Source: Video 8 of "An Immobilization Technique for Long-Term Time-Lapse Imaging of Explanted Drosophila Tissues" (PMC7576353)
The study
The authors dissect Drosophila tissues, hold them in low-gelling agarose under culture medium (Schneider's medium with insulin, serum and antibiotics), and film them for hours by two-photon microscopy.

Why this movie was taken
To test whether the method can be used to follow eye-antennal disc eversion, a shape change at the end of larval life. The explant is from a wandering third-instar larva: an eye-antennal disc still attached to the central nervous system. The disc has a columnar layer (disc proper: eye disc and antennal disc) continuous with a thin covering layer, the peripodial membrane. ubi-GFP-CAAX labels cell membranes throughout, shown in grey. No treatment is described. The opening card says single focal plane; the paper's matching figure is a maximum projection, so it is unsure whether all frames are single planes. Any arrows are the authors' marks. Clock hh:mm:ss, reading 05:59:10 in the last frame; frame interval not stated. Scale bar 40 µm.

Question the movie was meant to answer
Does the shape of the disc change over hours in culture, and if so where, how and when?

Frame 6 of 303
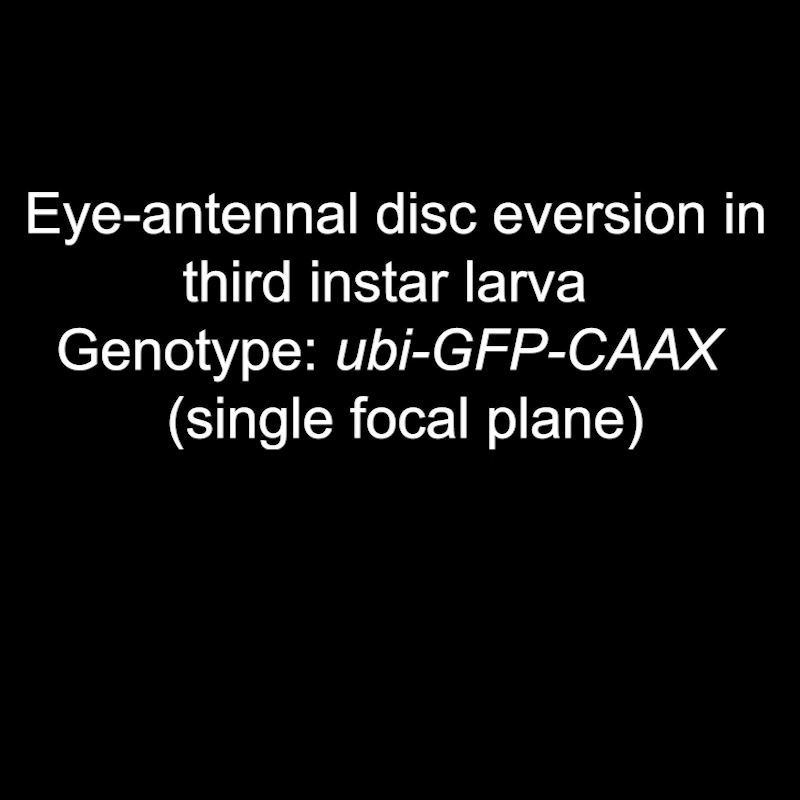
The eye-antennal disc is a flattened epithelial sac that will build the adult eye, antenna and much of the head capsule. One face, the disc proper, is a tall columnar epithelium divided into eye and antennal regions; it continues at its margins into the thin peripodial membrane, with a lumen between them. The eye disc stays tethered to the brain by the optic stalk, through which photoreceptor axons run. In the animal, rising ecdysone around pupariation triggers eversion: the folded disc unfolds and its apical surface ends up facing outside. Other discs suggest two mechanisms. In leg discs the peripodial layer contracts by myosin II before it opens (PMC6589077); in wing discs the disc proper can reshape itself largely without it (PMC11637009).

The experiment asks whether a disc from a wandering larva, removed from the larva but left joined to its central nervous system, changes shape over several hours. The listed medium includes no added ecdysone, although a ring gland, the hormone's source, could remain with the nervous system. GFP-CAAX outlines both layers but does not report force or hormone signalling.

This opening frame is only a title card, so the starting state is not yet visible. The word "eversion" is the authors' interpretation, still to be tested.

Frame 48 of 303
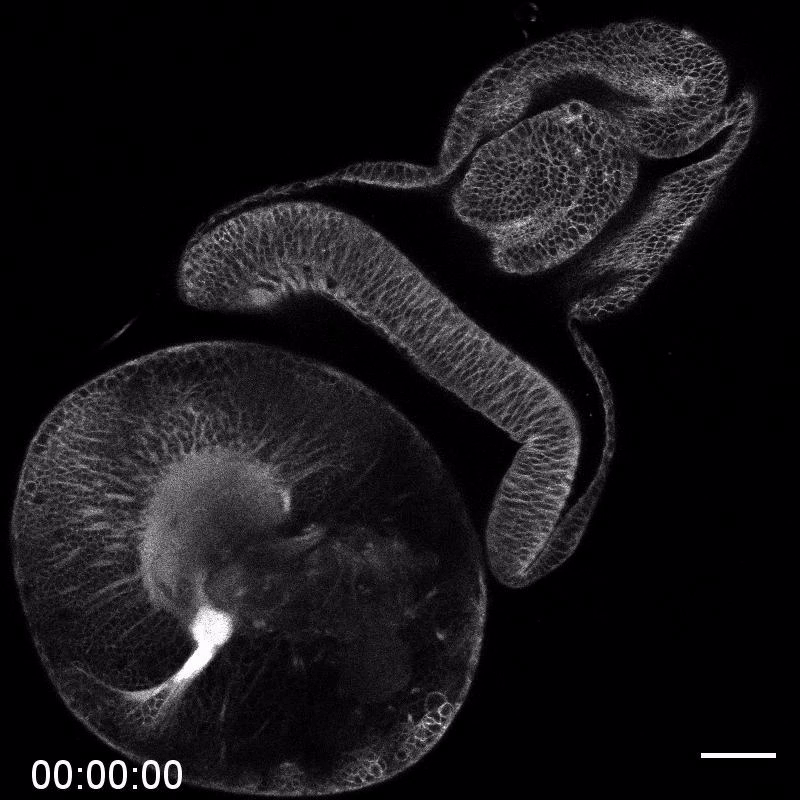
At time zero the disc is still a closed, folded sac, so this frame gives the pre-eversion baseline. The eye disc proper is a bent band of tall, tightly packed columnar cells, cut lengthwise beside the rounded brain lobe, and both its ends dip toward the brain. Thin epithelium, probably peripodial, runs from both ends of the band to the antennal region and encloses a dark lumen. At the end farther from the optic lobe's bright tract this sheet is already uneven: a wedge of taller cells, roughly twice as thick as the rest, lies against the columnar margin. Cuboidal cells are known at the boundary between retina and squamous peripodial epithelium (PMC10084860), so this is probably the normal margin rather than contracted tissue. The antennal disc is nested: a rounded central epithelium lies within surrounding folds. In antennal discs generally, the centre forms distal antenna and the outer folds more proximal parts, so this packing stores tissue that can later telescope outward.

In the brain lobe, GFP-CAAX is strongest in a compact tract reaching a diffuse core, probably neuropil; packed axon membranes would explain this, rather than higher activity. The optic stalk is not evident here. The sharp outlines fit a single optical section, so later changes must be separated from tissue tilting through the plane.

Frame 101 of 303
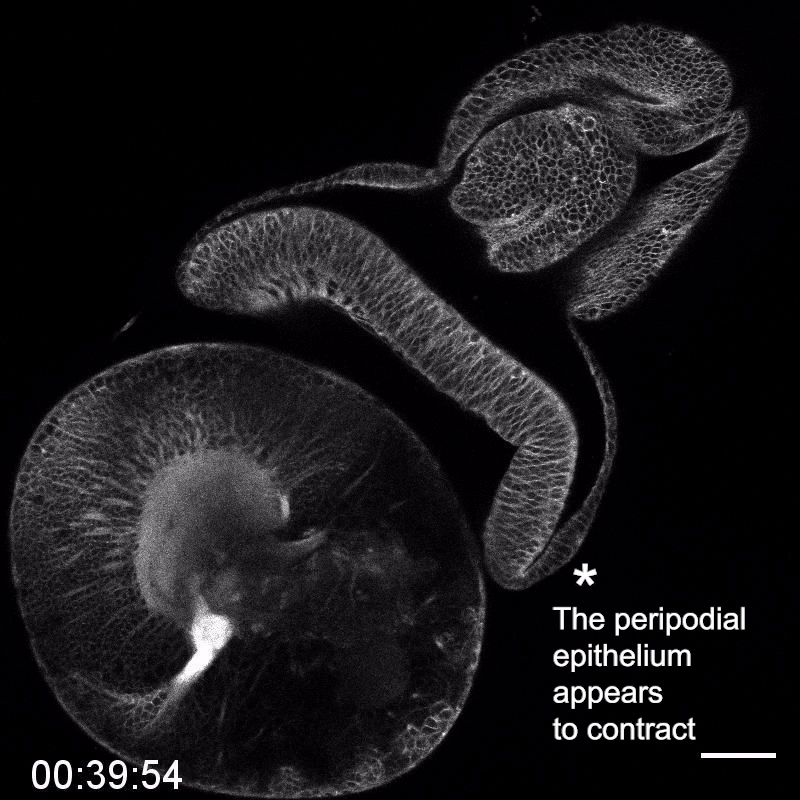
The disc is still closed after about 40 minutes, and eversion has not visibly begun. The eye disc keeps its bent columnar band, and the peripodial epithelium still spans both sides as a continuous, thin sheet, thickening where it meets the eye margin. The authors' "appears to contract" therefore marks where to watch: neither shortening nor thickening is clear there yet, and the clock stands at 00:39:54 while the labels appear.

The clearest change is in the antennal region, where the gap between the central epithelium and the tissue arching over it has narrowed. The folds may be settling or swelling together, but a slight tilt through the plane could do the same. A few large round cell outlines there are probably cells rounding for division.

The authors' labels confirm the peripodial epithelium but call the arching layer larval epidermis, where I had read antennal folds; its small, crowded cells look more imaginal than typical large polyploid larval epidermis, so its identity stays open.

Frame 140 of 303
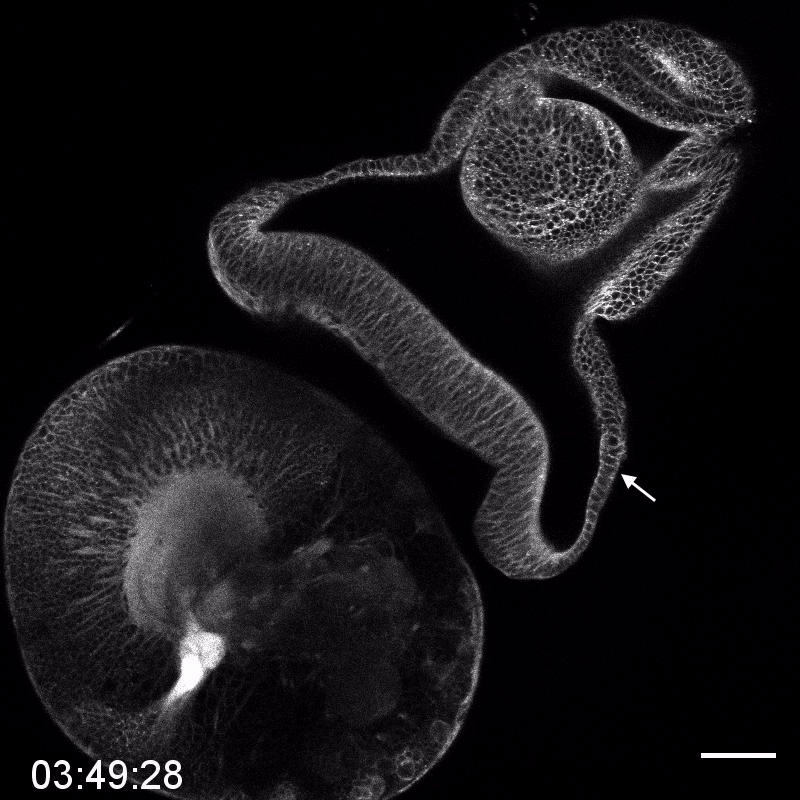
The eye disc margins turn toward the lumen while taller peripodial cells spread from the arrowed margin toward the antenna. This fits a contracting peripodial layer pulling the margins round, but epithelium sliding around the edge would look similar. Between about 00:40 and 01:10 little changes. From about 01:30 the wedge of tall cells, which lay against the arrowed margin from the start, lengthens along the sheet, and the authors' arrow follows its shoulder away from the edge. The span, about 6-7 µm thick at 00:40, is nearly uniform at about 16 µm by 03:39. The tight crease at the margin opens only after 03:09, into a rounded bend, and by 03:49 the sheet beside that bend is thinning again. At the other end the peripodial span shortens and columnar epithelium curls onto it. The lumen's section widens by about half.

In wing discs, peripodial contraction is reported to fold the disc proper (cited in PMC6589077); this marker cannot show the force. Near the antennal region, several cell outlines across the sheet suggest oblique cutting exaggerates its thickness.

The central antennal epithelium rounds up and its cleft disappears, by reshaping or tilt. The brain lobe keeps its outline, but its tract shifts about 10 µm inside that outline, so the lobe may be rolling and tilt of the explant is not ruled out. The sac remains closed.

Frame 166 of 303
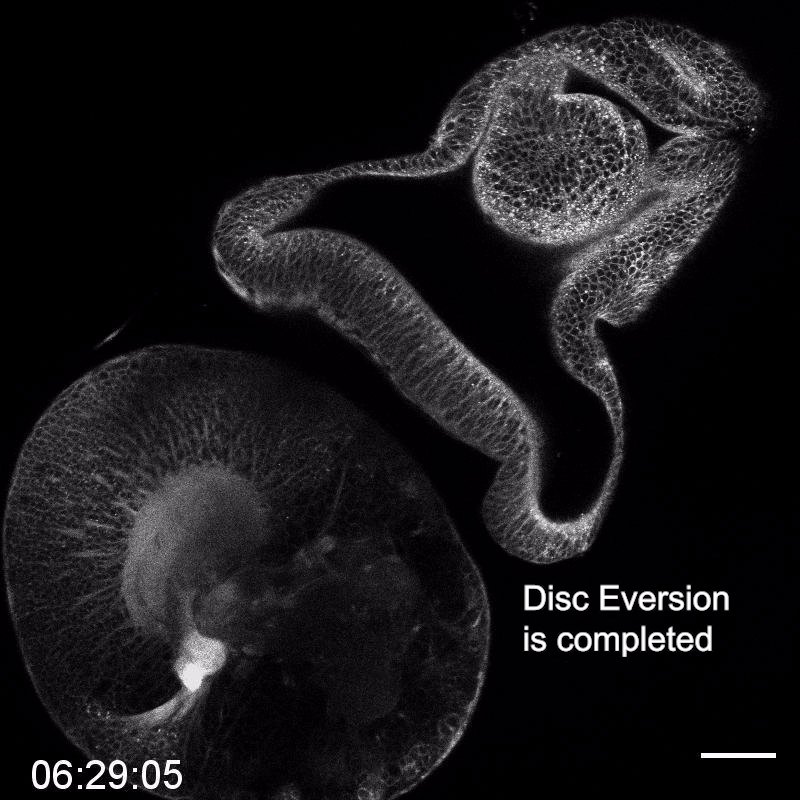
The disc finishes most of its reshaping by about 05:00 and then nearly stops, still as a closed sac. Between 04:09 and 05:09 the columnar eye margin on the arrowed side extends around the bend, widening the crease into a broad U. The adjoining peripodial span thins to about 6-7 µm, while the part beside the antennal fold reaches about 25 µm, with several cell outlines across it, and bulges into the lumen. The boundary between thin and thick tissue moves roughly 75 µm toward the antenna in about 100 minutes.

The thick state is therefore not a lasting, sheet-wide contraction. Peripodial cells may shorten near the antennal fold and stretch the span behind them, or the whole epithelium may be sliding round the margin; retinal epithelium does slide around this margin when peripodial junctions are lost (PMC10084860). Oblique cutting exaggerates the thick part. The far-side span changes little.

"Disc Eversion is completed" is the authors' reading: the plateau is visible, but the lumen has not opened. In leg discs opening follows peripodial contraction (PMC6589077), so a closed sac could be an early stage of eversion, not a failed one. The antennal epithelium shows more GFP-CAAX puncta, probably membrane vesicles or culture stress, so the halt could be an endpoint or declining tissue health.

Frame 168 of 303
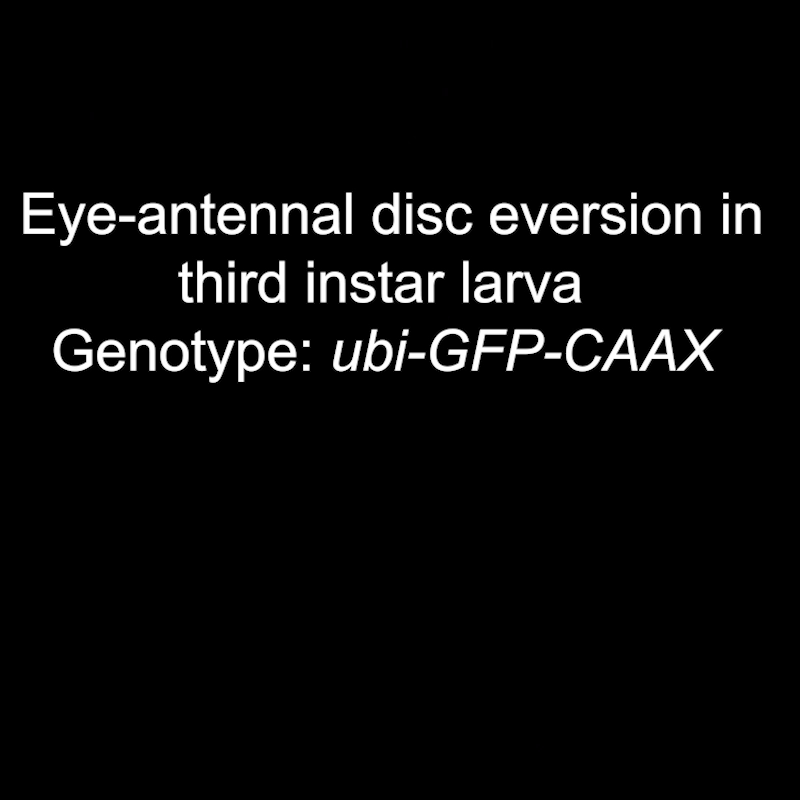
No tissue is in view, so nothing new can be said about the disc's behaviour. The first sequence ends at 06:29:05 with the eye margin curled round its broad U and the peripodial epithelium still continuous on both sides, so the sac had reshaped without opening. Because the movie's final clock reads only 05:59:10, a separate sequence or a replay probably follows.

This card repeats the title and genotype but does not say "single focal plane", so the next part may be a projection or another explant; that is a guess until tissue appears. A projection of the same disc would help test whether the thick peripodial stretch beside the antennal fold is real cell shortening or oblique sectioning. A second disc showing the same margin curling would make a chance tilt less likely.

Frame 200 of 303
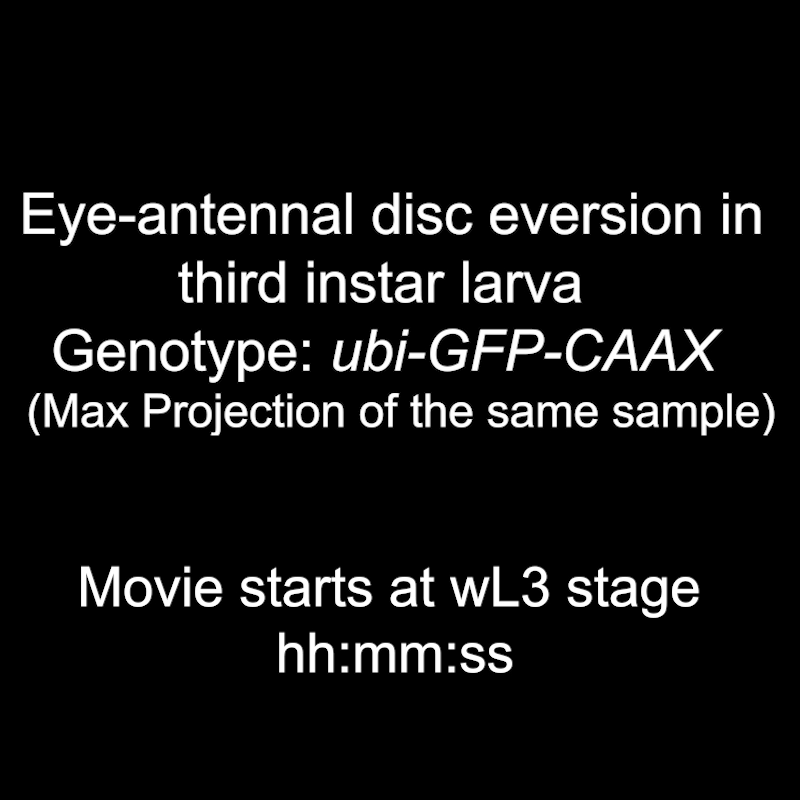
The disc itself is still out of view, but the card settles what comes next: a maximum projection of the same explant, starting again at the wandering third-instar stage, before pupariation. The second-disc possibility in my last note is therefore ruled out. Agreement between the two sequences would not be independent evidence that discs evert in culture.

The projection collapses the imaged depth, so epithelium that merely slid out of the single plane should still appear. If the eye margin truly curls and the peripodial epithelium shortens, the disc's overall outline should change mainly between about 01:30 and 05:00. If those changes were mostly local drift through the plane, the outline should alter much less. Tilting of the whole explant could also change the outline, and the tract that shifted inside the brain lobe makes this worth watching: a round lobe can roll without changing its outline, so its internal landmarks are the better guide. Because the peripodial and columnar layers will overlap, the projection will be poor at showing cell height or whether the lumen has opened.

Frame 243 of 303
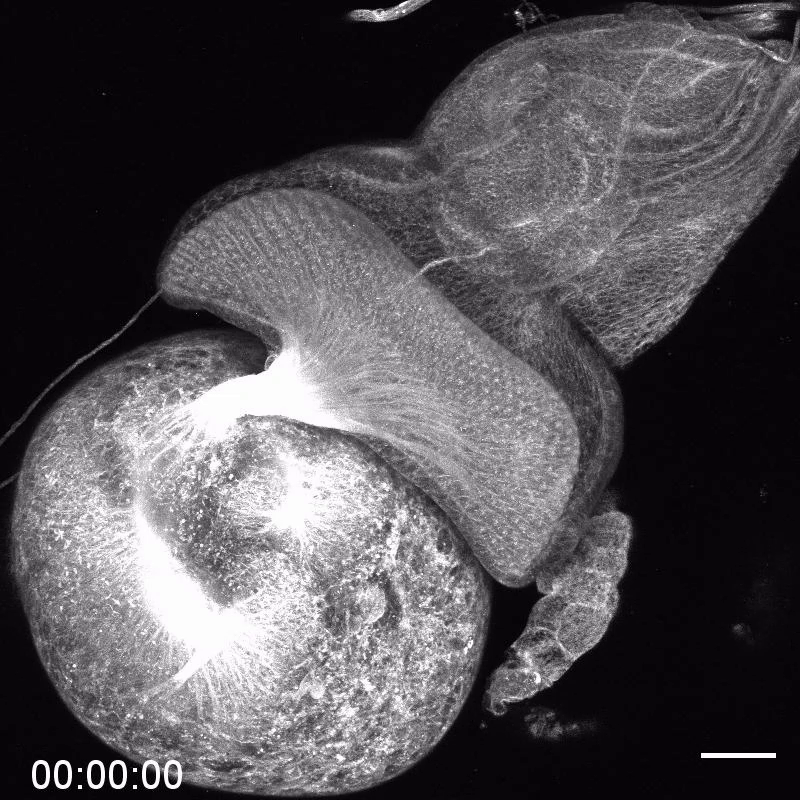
The projection shows an eye disc already well into retinal differentiation at time zero, which fits a wandering larva. Regular clusters, almost certainly developing ommatidia, fill the fan-shaped eye field, and their photoreceptor axons converge on the brain through the optic stalk, which lay outside the single plane. In eye discs these axons run along the basal surface to reach the stalk (PMC6107658). The stalk feeds a dense crescent in the optic lobe, probably the lamina plexus; packed axon membrane, summed through depth, explains the saturation there.

The antennal disc holds curved, roughly concentric folds, the stored tissue that eversion would unfold. Deep notches, each about 36 µm, separate it from the eye disc, giving a baseline outline for judging contraction. A thin fibre running from the antennal region to the edge of the eye field is possibly Bolwig's nerve, which in late larvae follows the midline of the peripodial layer (PMC4388393).

Large-celled tissue lying against the disc margin looks larval, perhaps fat body, but cannot be identified here.

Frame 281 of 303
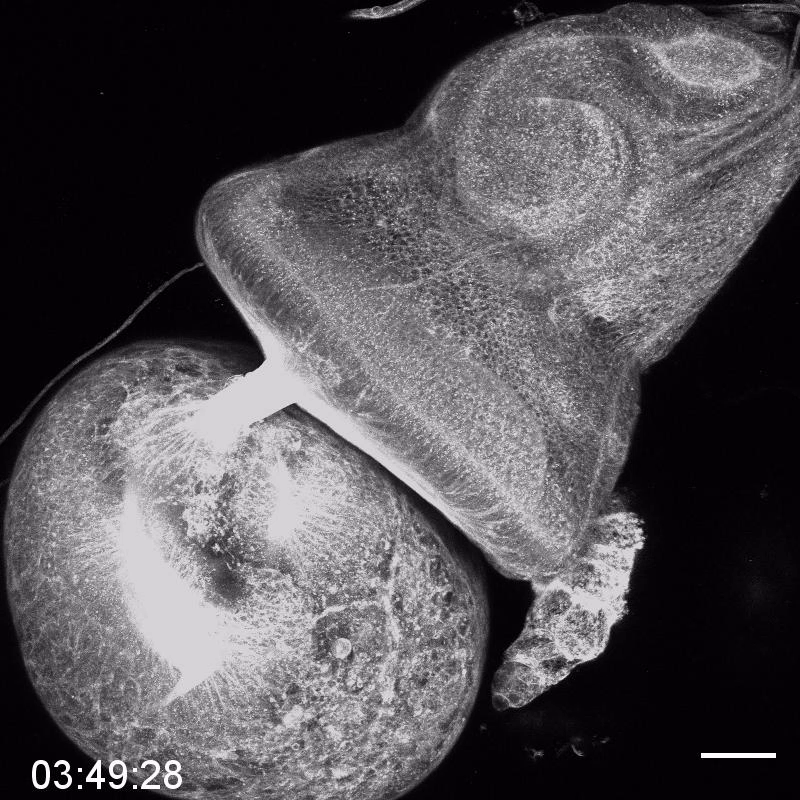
The eye disc is genuinely reshaping: its outline changes through the whole imaged depth, so local drift through one plane is no longer enough. Little happens by about 00:30. The tip farthest from the large-celled tissue begins to sharpen by about 01:20 and does most of its moving, roughly 20 µm, by about 03:00. The stalk-side epithelium rolls until it is seen edge-on: the fan of photoreceptor axons collapses into a dense strip facing the brain, and a crease parallel to that margin, sharpest near 02:30, divides side-on from face-on epithelium. A gap to the brain opens from about 02:00, reaches about 10 µm by 03:20 and is still forming at 03:49.

Part of this may be rotation. The brain lobe keeps its outline, but landmarks inside it shift by roughly 5-15 µm, as if the round lobe rolls; rolling alone would not explain the disc's changed outline.

Both notches between eye and antenna become shallower by about a quarter without disappearing, while polygonal cells, probably peripodial, come into clearer view between them. This fits margins being drawn together, but force and cell height remain unseen. The thin fibre can now be followed across the eye field toward the stalk, supporting Bolwig's nerve. The central antennal epithelium becomes a clear rounded coil. More puncta appear over the disc, so stress remains possible.

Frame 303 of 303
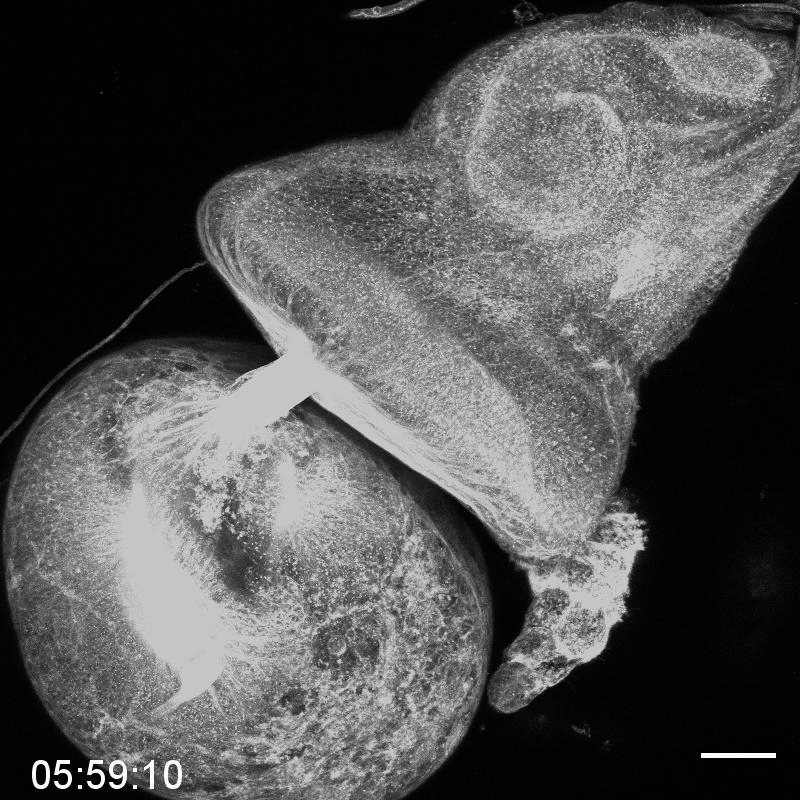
The eye disc keeps curling after 03:49, mainly at its stalk-side margin. Between 03:49 and about 04:40 the gap between this margin and the brain lobe widens from about 10 to 15 µm, then stays there. More of the optic stalk is exposed, and photoreceptor axons once seen as short fans become long, nearly parallel bundles along the edge. The differentiating retina now forms a rounded field bounded by a sharper edge. Afterward these movements become small, consistent with the single-plane plateau.

Margin contraction, bending of the columnar epithelium or sliding of tissue round the edge could drive the curl, and rotation may contribute. The brain's internal landmarks move little after 03:49, however, so this late retreat of the margin is not simply the explant rolling. The polygonal cells between eye and antenna fade, and a dense patch appears there, possibly folded or compacted epithelium. The antennal coil sharpens without telescoping outward.

The disc therefore reshapes over hours in culture, mostly at the eye margin and eye-antennal junction, but complete eversion is not shown. Persistent puncta leave declining health possible; frame brightness appears equalised over time, so gradual fading or loss of signal cannot be judged.

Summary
The eye-antennal disc is a closed sac: the columnar disc proper, which forms retina and antenna, joins the thin peripodial epithelium at its margins. In leg discs the peripodial layer contracts by myosin II before it opens (PMC6589077), while the wing disc proper can reshape largely on its own (PMC11637009); this membrane marker shows neither force nor hormone signalling.

At time zero the eye disc was a bent band with a differentiating retina, wired to the brain through the optic stalk, and the antenna lay folded. A wedge of taller cells already bordered one eye margin. Little changed until about 01:10. From about 01:20 the eye margins turned toward the lumen, and the tall-cell zone spread along the peripodial span, from about 6-7 µm thick to about 16 µm by 03:39. By about 05:00 the tissue beside the antenna was about 25 µm thick and the span behind it thin again. The stalk-side margin drew away from the brain from about 02:00, leaving a gap of about 15 µm by 04:40, and photoreceptor axons gathered into long bundles along that edge. Change then became small, to 06:29 in the single-plane sequence. The antennal centre rounded into a coil without telescoping outward. The lumen never visibly opened.

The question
The movie answers it partly. The disc clearly changes shape in culture, mainly at the eye margins and eye-antennal junction, from about 01:20 to 05:00. Frames 101, 140 and 166 show margin curling and peripodial change in section; frames 243, 281 and 303 show the outline changing in projection. Both sequences come from one explant, so they are not replicates.

How it happens stays unresolved. Peripodial contraction is plausible, but epithelium sliding round the margin, columnar bending and oblique sectioning are not excluded. Some rotation is likely: the brain lobe kept its outline while landmarks inside it shifted, in places by more than 10 µm, mostly before 04:00. Complete eversion is not shown. The authors' "completed" marks a plateau, which could be an early closed stage of eversion or declining health.

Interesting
Peripodial thickening travels. Tall cells start at the eye margin, spread toward the antenna and leave a thin span behind, whose boundary advances roughly 75 µm in about 100 minutes. This could be a wave of shortening or the sheet sliding round the edge, as retina does when peripodial junctions are lost (PMC10084860). I am confident of the pattern in this plane, less of its cause. Photoconverting a patch of margin cells would separate the two; myosin II imaging with full z-stacks and laser cuts would test force.

The eye disc curls while still tethered by its axons, which become long, parallel bundles. The stalk could act as a pivot or carry tension, perhaps also turning the brain lobe. The rearrangement is clear; its mechanical role is a guess. Cutting the stalk before 01:00, and measuring recoil and lobe rotation, would test it.

The large-celled tissue beside the disc brightens by about 40% while disc and brain stay nearly level, mostly by 02:00, and has a ragged edge by 03:00. It therefore changes early, around when the disc starts to move, not only at the end. This could be ecdysone-triggered remodelling or culture damage; the tissue's identity and the cause are unknown. Cell-type markers, an ecdysone reporter, death dyes, explants with and without added 20-hydroxyecdysone, and unilluminated controls would separate these.

